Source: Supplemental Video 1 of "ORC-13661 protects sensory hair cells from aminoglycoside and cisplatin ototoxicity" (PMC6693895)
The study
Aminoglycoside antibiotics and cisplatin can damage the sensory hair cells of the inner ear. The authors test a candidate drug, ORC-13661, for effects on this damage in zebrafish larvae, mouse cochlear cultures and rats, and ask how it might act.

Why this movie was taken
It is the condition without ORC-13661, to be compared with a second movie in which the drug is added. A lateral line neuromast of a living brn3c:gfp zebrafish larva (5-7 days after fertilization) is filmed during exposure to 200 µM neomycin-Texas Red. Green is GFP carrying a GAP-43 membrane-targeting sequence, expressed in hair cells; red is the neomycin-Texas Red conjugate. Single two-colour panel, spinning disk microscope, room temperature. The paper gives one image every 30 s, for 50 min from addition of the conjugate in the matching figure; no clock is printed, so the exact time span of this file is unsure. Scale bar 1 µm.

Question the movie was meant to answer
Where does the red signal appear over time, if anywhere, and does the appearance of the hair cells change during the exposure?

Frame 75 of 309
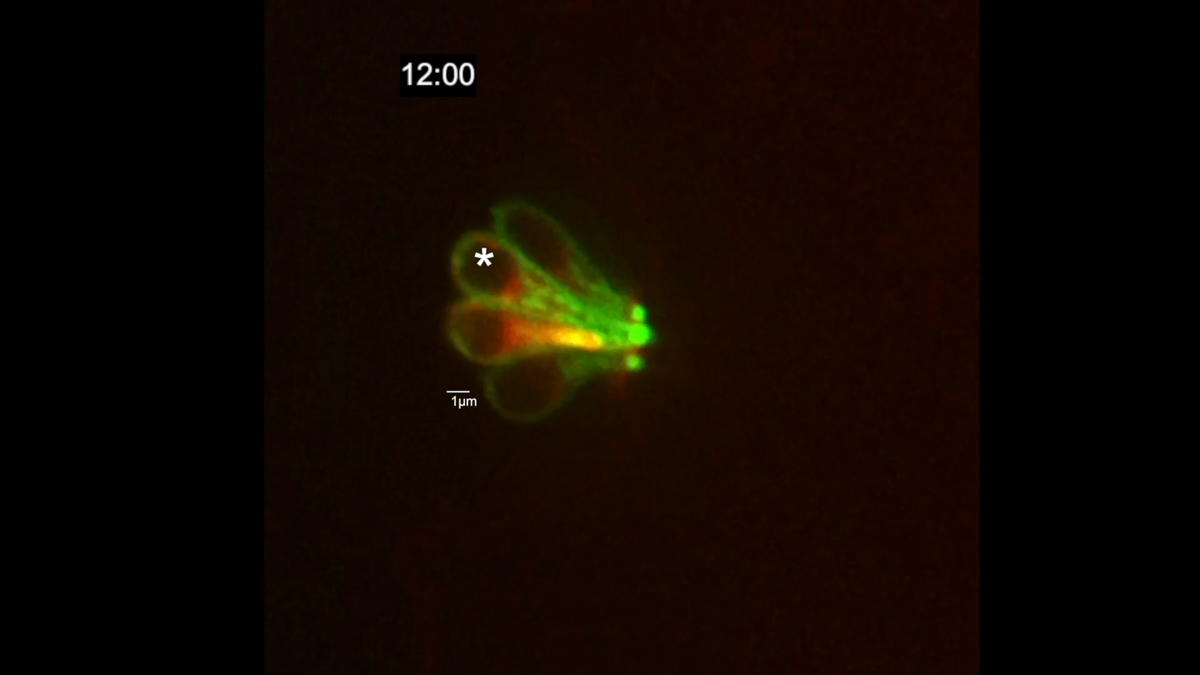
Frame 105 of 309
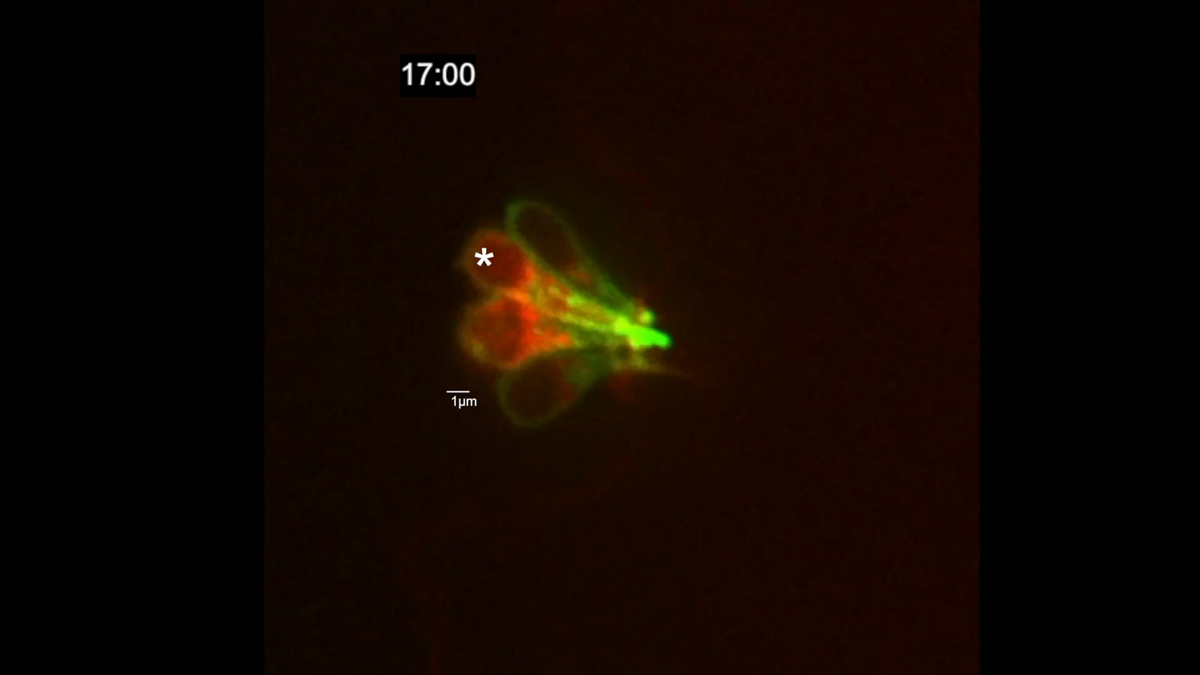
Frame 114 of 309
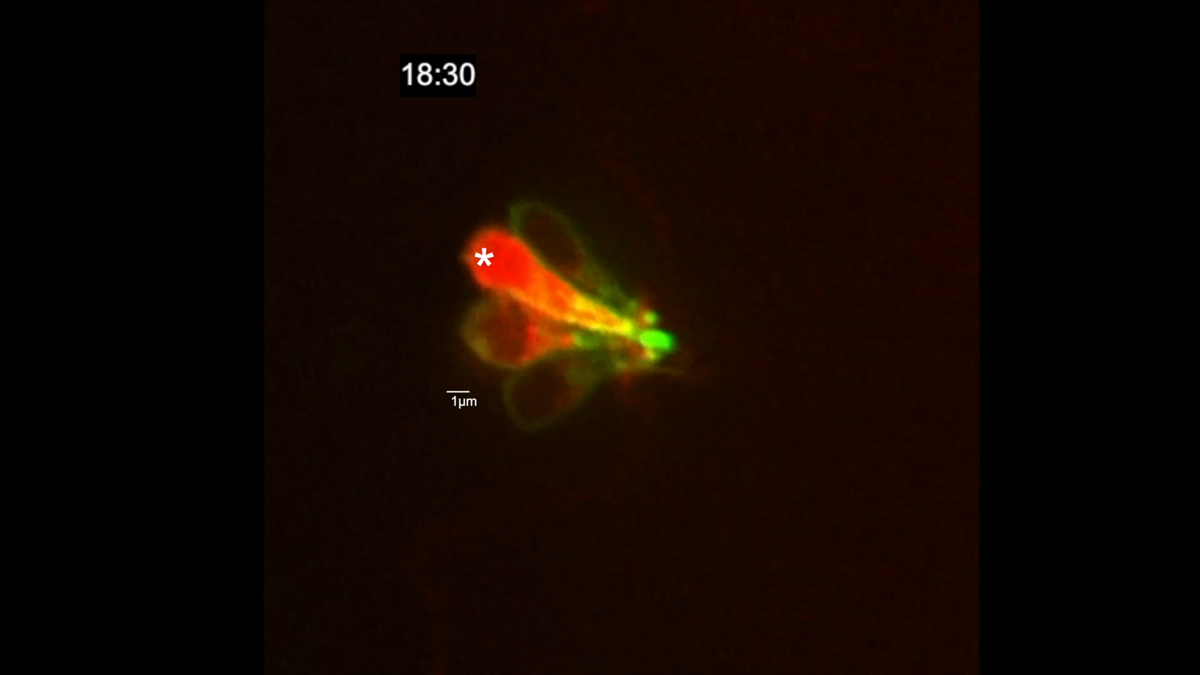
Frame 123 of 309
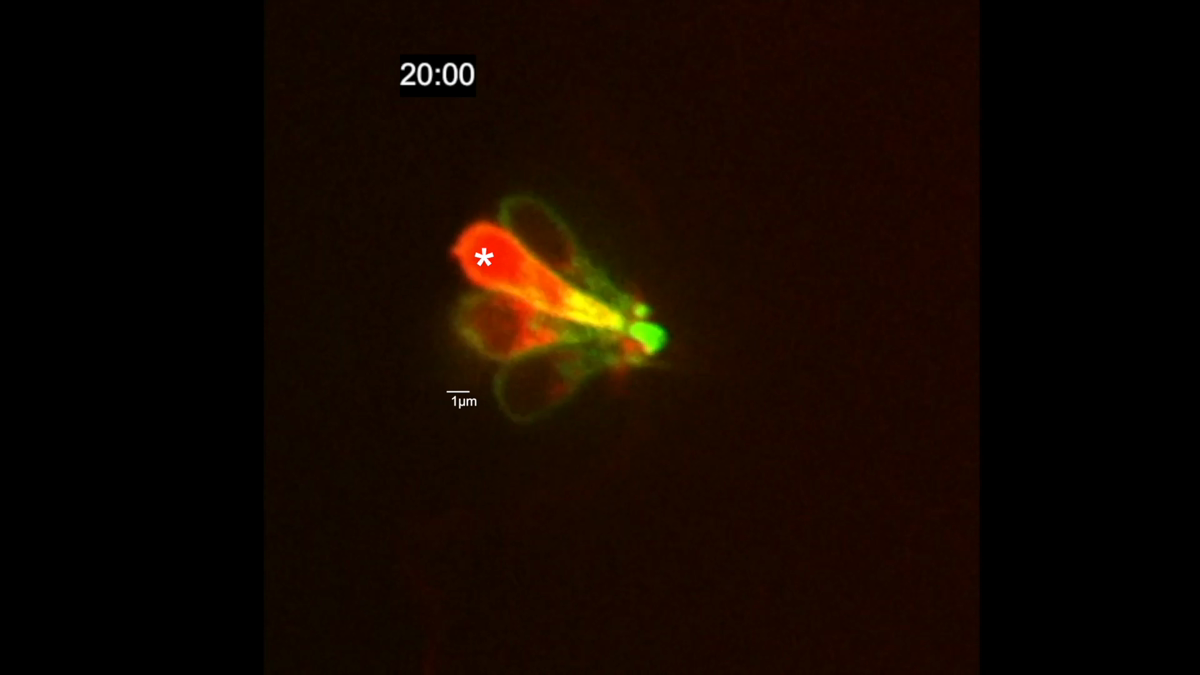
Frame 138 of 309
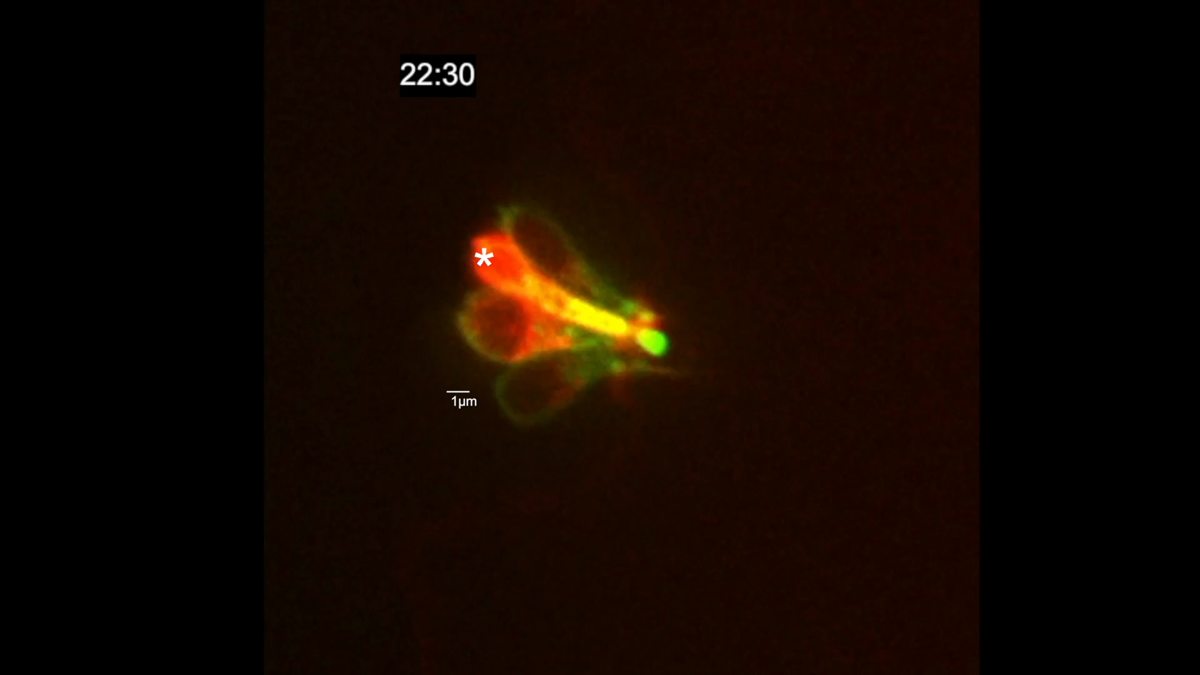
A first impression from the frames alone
The lagging hair cell fills abruptly, including its nuclear region, and overtakes the cell that loaded first. Frames: the asterisked base is dark at 16:00, moderately filled at 17:00, and nearly uniformly dense by 18:30, while the outer cells stay faint and the neighbour's nuclear region stays drug-poorer. A simple steady entry rate would not give such a step. Inference: candidates are organelle rupture, a surge of channel or membrane-leak entry with intracellular binding, or unmasking of binding sites. Visible shrinkage follows within about 4 min, so the step may mark commitment to death or already be part of it. The plane also changed at 17:00, so the exact onset is uncertain.

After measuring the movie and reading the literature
One hair cell abruptly fills with antibiotic
In one movie, one of four outlined zebrafish hair cells that had been taking up labelled neomycin slowly became brightly filled, nucleus included, within about two minutes, and shrank a few minutes later; why it filled is untested.

What cannot be tested comes first. The movie has one optical section and two colours, so membrane leak, channel entry, lysosome rupture and dequenching cannot be separated, and drug per cell volume cannot be measured. The evidence is one cell of four outlined, in one movie.

Zebrafish hair cells bathed in labelled neomycin load slowly at first. The asterisked cell stays dark over its nucleus for about 16 minutes. Between frames 104 and about 117 it fills. Its nuclear region gains 38, 53, 50 and 45 units in successive 30 s exposures until it clips; the largest earlier gain was 7. The acceleration is 49-65 times in the nuclear region, but 24 times over the whole-cell section and 19 times in the neck. The smaller figures are the fair estimate for the cell. Part of the nuclear change is loss of contrast with the cytoplasm, from 0.4 to about 1, with the last values limited by clipping.

Under one test applied to all four cells, the fastest two-minute rise is 187 units here and 30, 13 and 7 in the others. The bath is constant.

Focus is the main threat. The neuromast tilted at exposures 31-33, green in a second spot and in the neck fell, and local green correlation was unstable. Against this, red kept climbing for four more exposures while green in the main spot held at 25-28 and the outer cells stayed flat. Tilt may blur the onset; I think it unlikely to make the step.

The cell body then loses about a third of its area between printed 21:00 and 23:30. Shrinkage therefore cannot have caused the brightening. Red more than doubled over the section with no region dimming, and stayed far above the bath. My inference is a surge of entry with binding inside, near the start of death. Dequenching remains open.

Three of four outlined cells show no such step. The neighbour's neck became very bright more gradually. An early hot neck is a weak second candidate that I do not count. The protected movie has no filled cell and cannot test repetition.

Figure 11 shows this same cell dark at 10 minutes and full at 20, described as progressive accumulation. All supplement pages were viewed and none shows this experiment. The nearest paper opened, PMC11602426, reports calcium rises before fragmentation but, in the passages read, no drug trace up to death. The likeliest prior report could not be opened. This is a clear single-cell lead, not a rule or a mechanism.

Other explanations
1. Dequenching or unmasking of binding sites without new entry (about 14%). Not excluded by any measurement here.

2. Rupture of lysosomes and redistribution (about 10%). For: puncta and perinuclear bright spots before the step. Against: whole-section red more than doubles, unless stored dye was self-quenched. In PMC11602426 neo-TR is mostly diffuse and GPN/bafilomycin did not protect against neomycin.

3. Plane or tilt change (about 12%). For: tilt at exposures 31-33, green falling in a second spot and the neck, low green correlations. Against: red climbs for four further exposures while green in the main spot is 25-28, and the outer cells stay flat. It could move the onset by about 30-60 s.

4. Smooth uptake crossing a display ceiling (about 4%). Against: the slope changes below saturation in every region measured, 19x to 65x.

5. Shrinkage concentrating dye (about 3%). Against: area falls after saturation.

6. Display rescaling or bleaching (under 2%). Bath and outer cells are flat.

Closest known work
Nearest opened: PMC11602426 (passages). Same: zebrafish lateral line, acute neomycin death; mitochondrial calcium rises in 16/16 dying cells, aligned to fragmentation, with large cytosolic rises; neo-TR diffuse plus vesicular. Differs: neo-TR imaged after a 5-min pulse, no per-cell drug trace up to death in those passages. Left as new: one single-cell drug trace showing a roughly 20-fold acceleration, loss of nuclear contrast and a 4-5 min lag to shrinkage.

Also opened, passages only: PMC3144223, live GTTR in cochlear explants, rise-and-plateau curves; late GTTR between cells, possibly from damaged cells. PMC3469417, GTTR pulse labelling. PMC8133782, GTTR loading and channel block. PMC12364911, rapid phosphatidylserine externalisation by aminoglycosides.

Could not open: two guessed ids for Hailey 2017, Esterberg 2016 and Esterberg 2013. Hailey 2017 is the likeliest prior report, so absence from print is not established.

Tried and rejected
- Display rescaling, and shrinkage concentrating dye: tested and rejected. Plane change as sole cause: disfavoured, not fully excluded.
- My first figure of '70-fold': withdrawn as a whole-cell value; the polygon gives 24x and the neck 19x.
- A second step in the early hot neck (p90 145 to 249 over 10-12 min): the fixed neck spot rises only 52 in its fastest 2 min, and its cell is unidentified. Not counted.
- Direction of filling: unresolved at 30 s.
- Red-mask growth during the fill as swelling: rejected, a fixed threshold grows with brightness.
- Cell-height profiles of neighbour and lower cell: unreliable late (8 and 28 px at exposure 98 are failed peaks), so no claim on their shrinkage.
- A 63-unit jump in the asterisked spot at exposure 80: late, during collapse and movement, not interpreted.

